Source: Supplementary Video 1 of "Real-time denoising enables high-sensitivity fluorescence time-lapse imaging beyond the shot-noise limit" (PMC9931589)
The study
The authors develop DeepCAD-RT, a self-supervised neural network meant to reduce photon shot noise in fluorescence time-lapse images, and link it to microscope acquisition software. They test it on several animals and fluorescent indicators.

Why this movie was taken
It demonstrates the software during an imaging session. After a title card, it is a screen recording. Left: acquisition control windows (ScanImage, according to the text), including a laser power control. Centre top: DeepCAD-RT settings. Centre bottom: the DeepCAD-RT display, two grey-scale panels of the same field; by the paper's description these are raw and network-processed images, apparently raw on the left, though they are unlabelled in the frames seen. Right: a camera view of a mouse under the objective, with a recorder clock. The mouse and indicator are not stated for this video; the paper's mouse calcium imaging used awake, head-fixed mice expressing GCaMP6f (brighter when calcium rises), at 30 Hz. No scale bar is visible in the frames seen.

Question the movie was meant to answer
How do the raw and processed image streams compare, in appearance and timing, while the microscope is acquiring?

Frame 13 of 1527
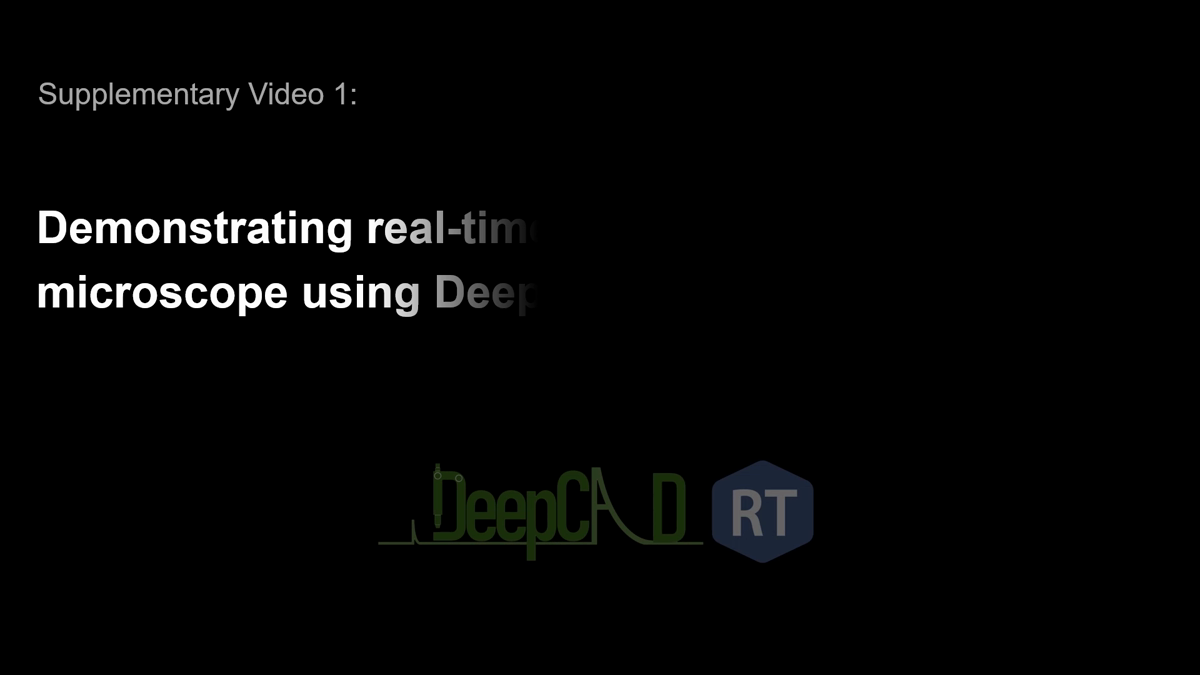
The system is probably the cortex of an awake, head-fixed mouse whose neurons carry a fluorescent calcium indicator. This video does not name the animal's line or the indicator, but the paper's mouse calcium recordings used GCaMP6f. When such a neuron fires, voltage-gated channels open and calcium enters its soma, dendrites and axon. Calcium binds the indicator's calmodulin domain, which changes shape and brightens the attached GFP. In other work, GCaMP6f brightens within tens of milliseconds of a spike and fades over a few hundred, as pumps and exchangers clear the calcium and the sensor releases it. A 30 Hz recording can therefore follow these transients, though it cannot time each spike in a burst.

Each pixel collects few photons in such a short frame, so random photon counts can hide small transients and thin neurites. More laser power would help, but it risks heating tissue and bleaching the indicator. The experiment asks whether processing during acquisition can reveal the same cells without that cost, and without distorting or delaying their signals.

No tissue is visible yet. The frame holds only a partly revealed title, so the neurons' activity and the mouse's behaviour are still unknown.

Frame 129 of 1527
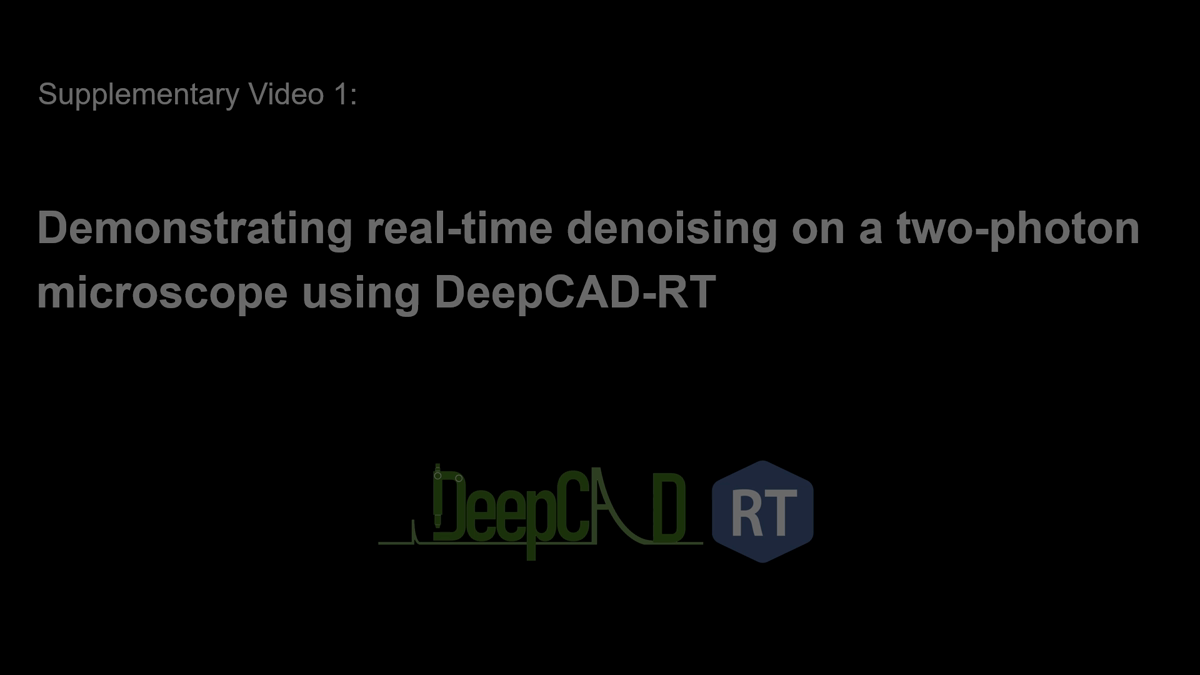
No neurons or mouse have appeared yet, so nothing can be said about their activity. The completed title, now fading, does say that the microscope is two-photon, which tells us how the tissue will be sampled.

If the indicator is a GFP-based sensor such as GCaMP6f, its chromophore must absorb two near-infrared photons almost at once. That happens efficiently only at the laser focus, so fluorescence should come from a thin layer of somata and neurites, with little from cells above or below. Near-infrared light also scatters less than visible light in brain tissue, so neurons hundreds of micrometres deep can be recorded in a living cortex.

The cost is that the focus rests on each spot of a neuron only briefly as it scans, so few sensor molecules emit per visit. This probably explains much of the photon shortage described earlier.

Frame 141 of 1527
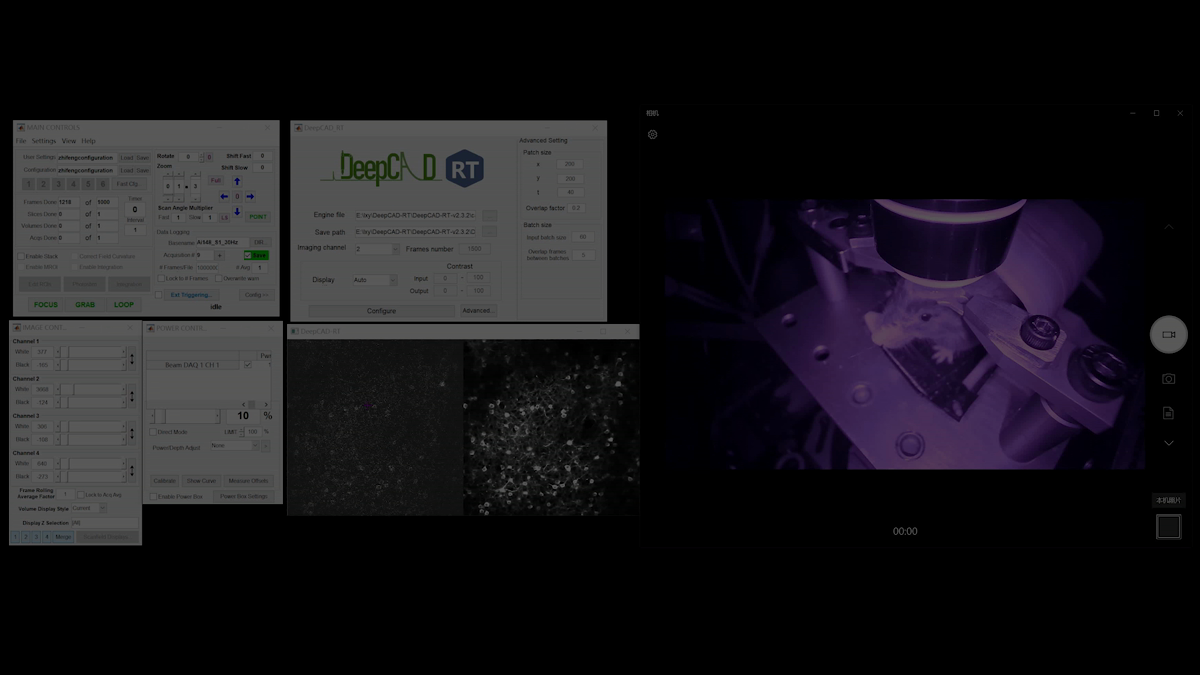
The mouse now lies head-fixed beneath the objective, but its neurons are not being scanned: the microscope reads "idle", and its counter holds 1218 frames against a target of 1000. The two panels therefore probably hold images from an earlier run and say nothing about present activity.

The file name appears to begin with "Ai148", a mouse line that carries a Cre-dependent GCaMP6f gene, which strengthens the earlier guess about the indicator. In that line, Cre also switches on the transactivator tTA2, which drives strong sensor expression in the chosen neurons.

The right panel shows many compact bright spots, probably neuronal somata, scattered through the field, while the left panel shows only faint grains there. Somata can differ in brightness because of firing, sensor level or position relative to the focal plane, and a still image cannot separate these. The panels may also differ in contrast scaling. Laser power is set to 10%, though its value at the tissue is unknown.

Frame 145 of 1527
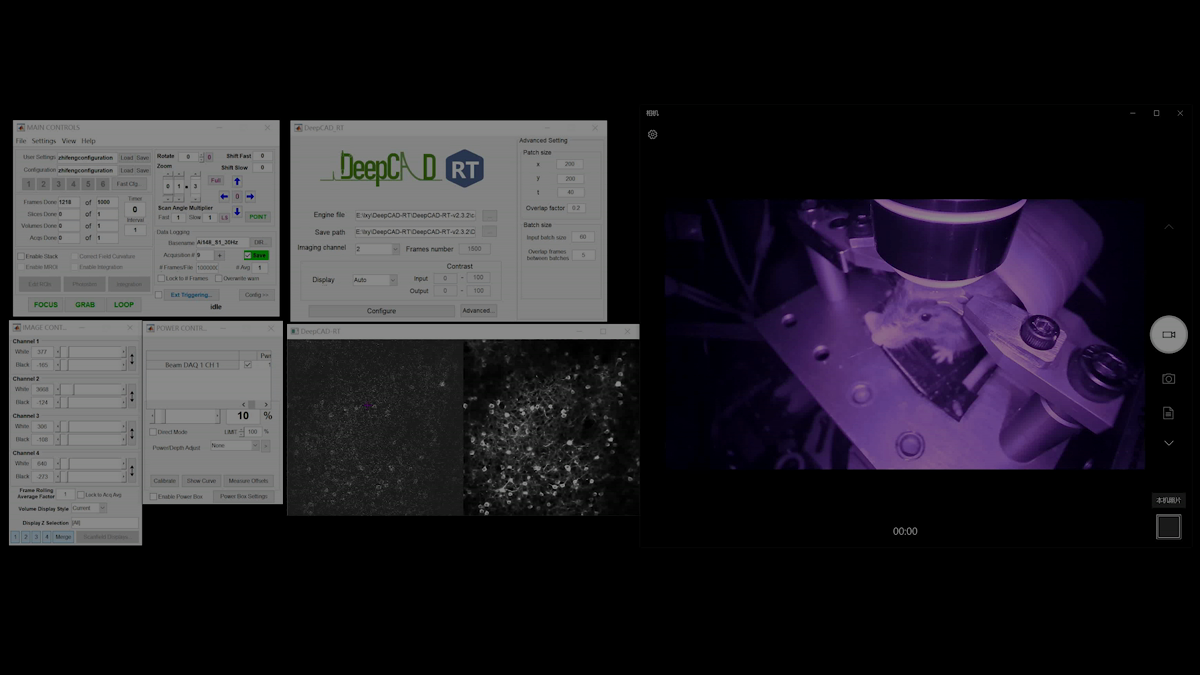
The neurons show no new calcium activity here. The panels brighten together with the control windows as the recording fades in, so the gain is not an indicator response. The microscope is still idle at 1218 frames, the camera clock reads 00:00, and the mouse holds the same posture.

The file name is now readable as "Ai148_S1_30Hz". This supports the mouse line and 30 Hz rate suggested earlier. "S1" may mean primary somatosensory cortex, where neurons respond to touch and whisker movement, but it could equally mean a session or site.

A few cells in the left panel look like faint rings. In other work, GCaMP6 stays mostly in the cytoplasm and out of the nucleus, so a healthy soma cut through its middle appears as a bright rim around a dark centre. If these rings are real, that panel does carry cell structure beneath its noise.

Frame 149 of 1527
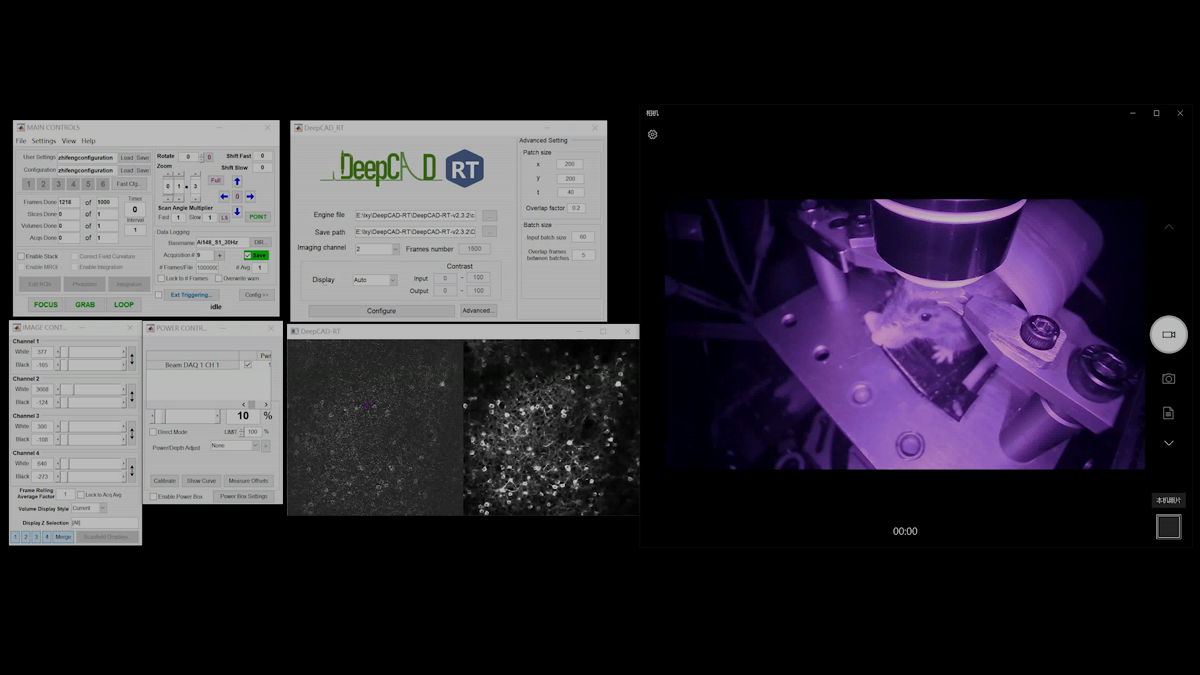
The neurons still show no new activity. The microscope remains idle at 1218 frames, and the same somata keep their relative brightness in the right panel as the whole recording continues to fade in. A live field at 30 Hz would probably show some cells changing, so this fits a held image from an earlier run.

The mouse has not visibly moved, but this step covers only four frames of the recording, so its stillness says little about its behavioural state. Its eye appears open, which fits wakefulness but does not prove it, since mice can keep their eyes open under anaesthesia.

The even, single-hue lighting of the animal suggests near-infrared illumination. If so, the mouse would barely see it, because its rods and cones respond very poorly at those wavelengths, and it would add little visual drive to the cortex.

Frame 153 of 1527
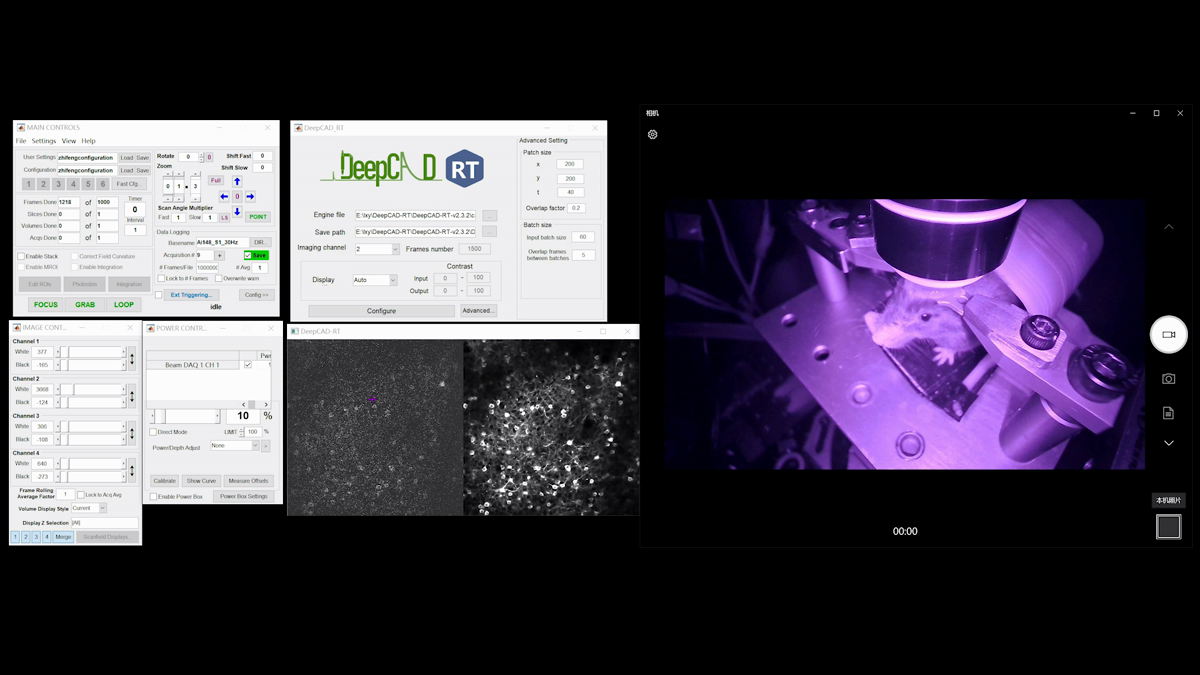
The neurons still show no calcium response. The same somata keep their relative brightness, the microscope remains idle at 1218 frames, and the whole screen brightens together as the fade-in finishes. The mouse keeps its posture, with its forepaws at the edge of its support, and the camera clock still reads 00:00.

At full brightness, the right panel shows a dim haze between many somata. This is probably neuropil, the mesh of dendrites and axons that also carries the indicator. Most of these processes are too thin to resolve singly, so their calcium signals blend, and in other work this blend contaminates measurements from nearby somata (PMC8060029). Some haze could instead be out-of-focus light or residual noise.

The display contrast is set to "Auto", so brightness differences between panels cannot be read as differences in calcium.

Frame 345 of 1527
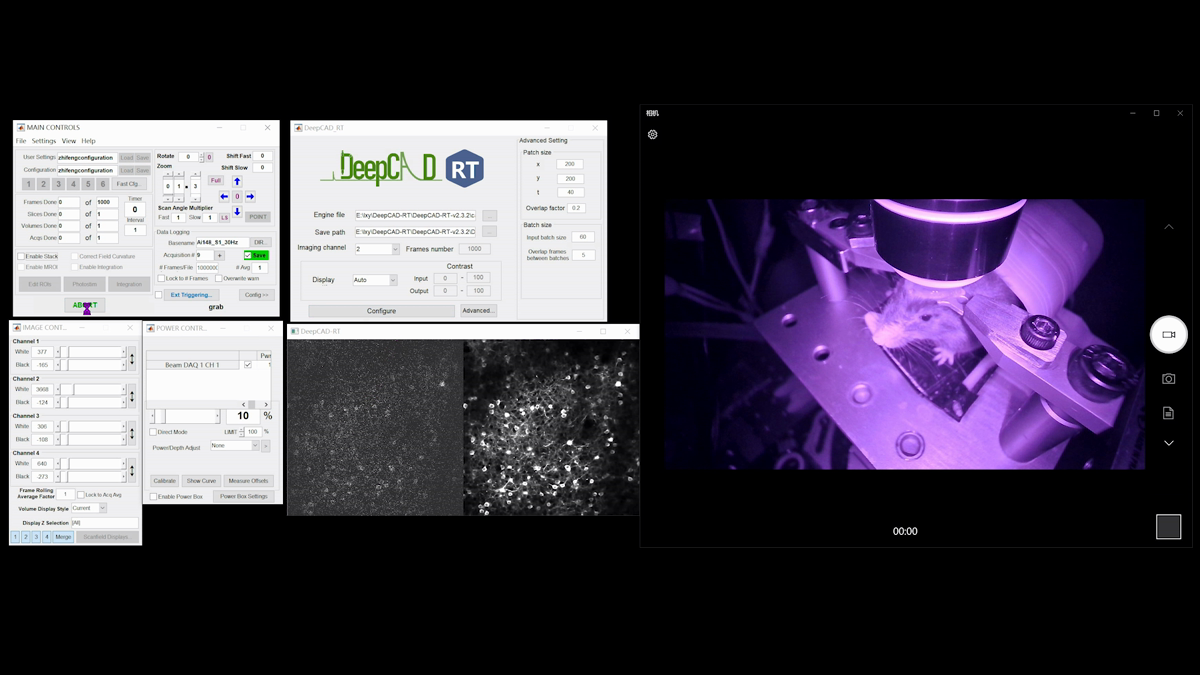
The neurons are about to be scanned, but no new calcium signal has reached the display. The microscope stays idle until the operator starts a recording, then reads "grab" with 0 frames done. The same somata keep the same brightness and surrounding haze throughout, which strengthens the view that these are held images from an earlier run. At 30 Hz, the target of 1000 frames is about 33 seconds of cortical activity.

The first new images may lag behind the cells. The software appears set to take 60 frames per batch; if it waits for a full batch, that is about two seconds, longer than a typical brief GCaMP6f transient. A neuron's calcium could then rise and be cleared before its brightening is displayed.

The mouse keeps its posture for the whole interval of about six seconds, with no obvious startle or paw movement. Its whiskers blur and reappear in the live camera view, so they move at times, although the recorder's clock still reads 00:00.

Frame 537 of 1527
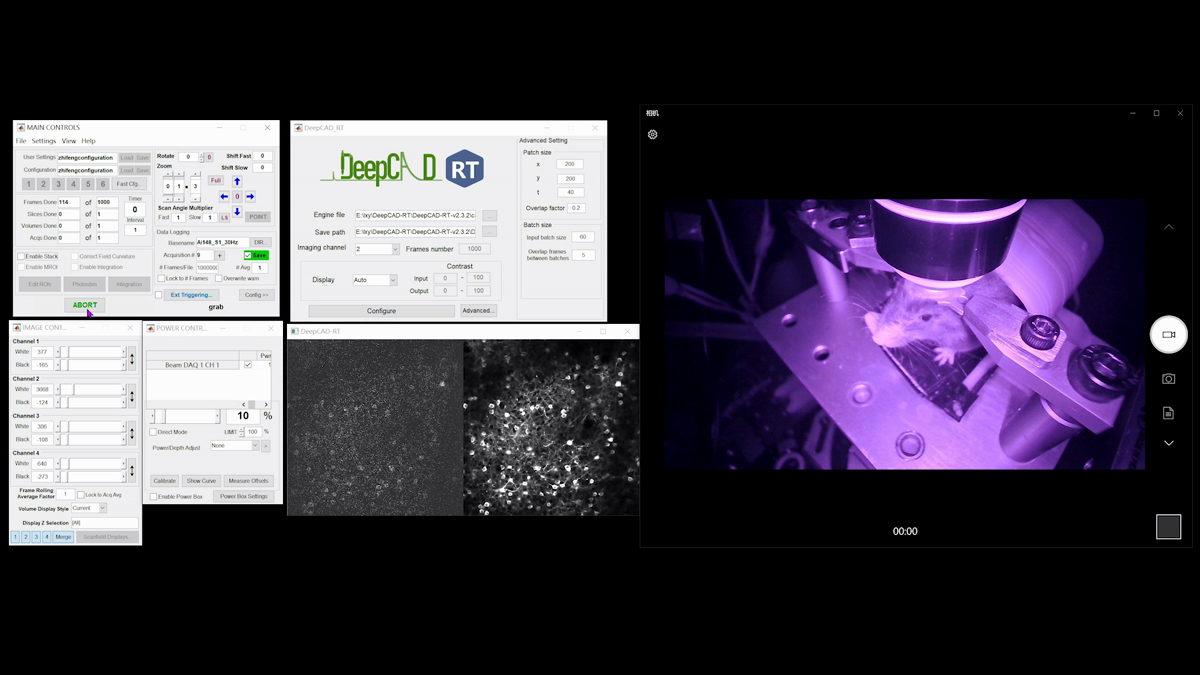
The neurons are now being scanned, but their calcium signals have not yet reached the display. The microscope counts 114 of 1000 frames, nearly four seconds of cortical activity at 30 Hz, while the same somata keep the same brightness in both panels. Frozen cells alongside a rising counter show that these are held images, so the lack of flicker is not neuronal silence.

In awake cortex, some neurons would be expected to fire within four seconds, and a brief GCaMP6f transient could rise and fade unseen. My two-second estimate for the delay now looks too short. Nearly two 60-frame batches have been collected, so queuing, processing or a deliberate display buffer probably adds to it.

A glow appears between the objective and the head about two seconds before the first frames are counted, probably the laser reaching the tissue. At that moment the mouse's whiskers swing and its face moves slightly, perhaps a brief reaction to a shutter or scanner starting. Its whiskers move on and off after that, while its forepaw stays in place.

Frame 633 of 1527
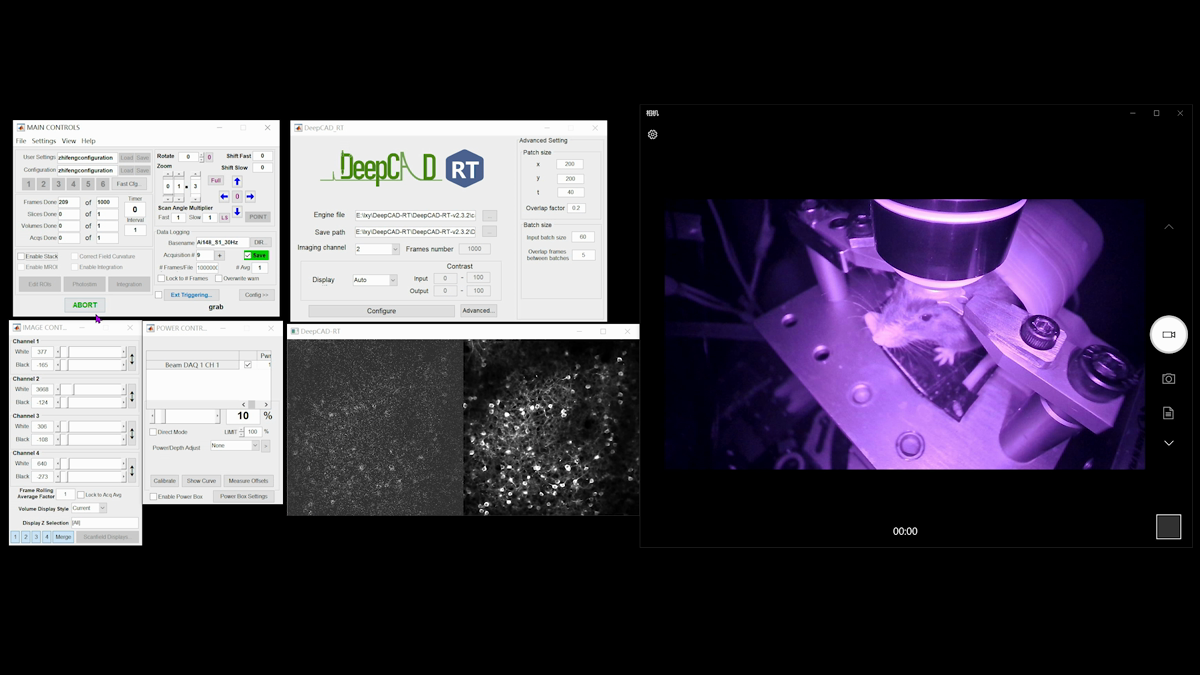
The cortical neurons now show changing calcium signals: the held image gives way to moving data at about 147 acquired frames. If display starts at the first frame, the cells appear roughly five seconds late, longer than the two-second estimate I had already doubted. The new images show the same rows of somata, so this is the earlier site, with little tissue shift.

One soma in the left quarter of the field is bright in both panels when display resumes. It dims within about half a second in the raw panel, but hardly at all in the processed one, where it sits near the top of the display range. Another at the upper margin fades over roughly a second and a half. These decays fit calcium being cleared after spiking, probably a burst in the slower cell. Agreement between panels argues that the first signal was not created by the network.

A branching process at the upper edge brightens briefly in the right panel, probably a dendrite filling with calcium. Back-propagating spikes or local dendritic events could cause this. The mouse shows no large movement.

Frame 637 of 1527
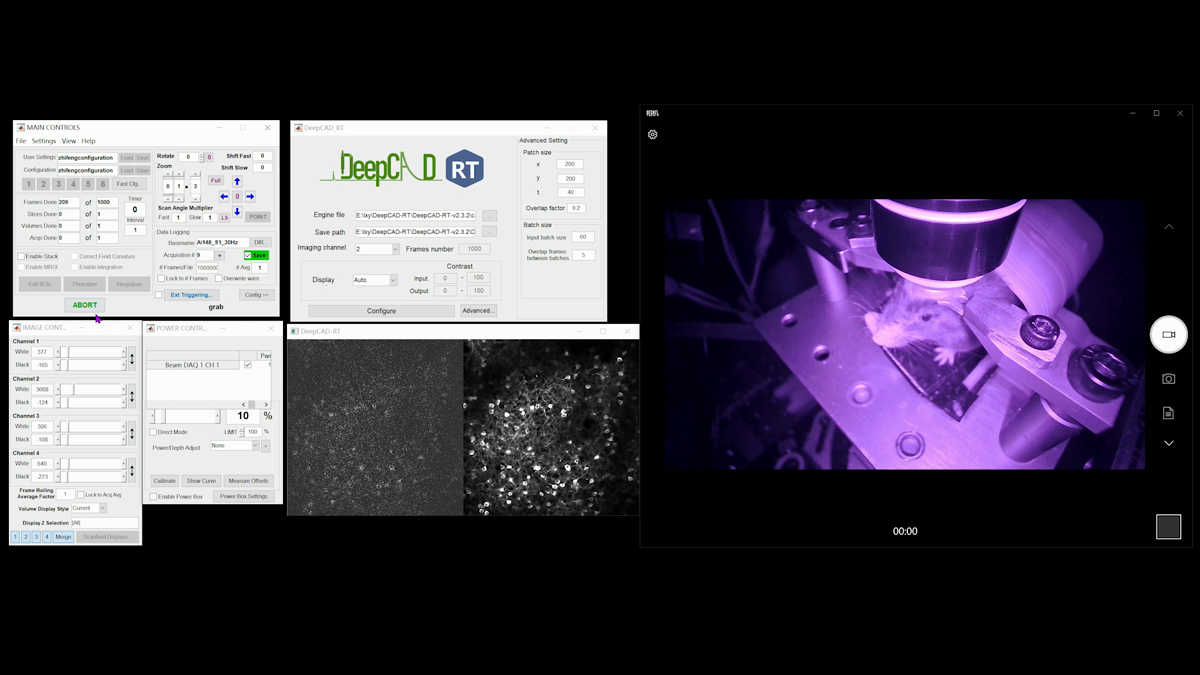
The neurons show no clear new calcium transient: the same somata and surrounding neuropil keep their relative brightness in the right panel. The microscope gained only about one frame per movie frame in earlier notes, so this step lasts roughly 0.13 seconds. That is too short for a GCaMP6f transient to fade fully, and its lack of change does not mean the cells are silent.

The mouse keeps its head, eye and forepaw in place. Fine whiskers around its snout look clearer now, but the whole camera view also sharpens, so this is not good evidence of whisking. In other work, mice whisk at roughly 5 to 15 cycles per second, so one sweep could fit inside this interval.

If "S1" does mean somatosensory cortex, whisker movement could drive some of these cells. With a display lag of about five seconds, however, the activity shown now would belong to earlier behaviour, so the two views cannot be matched directly.

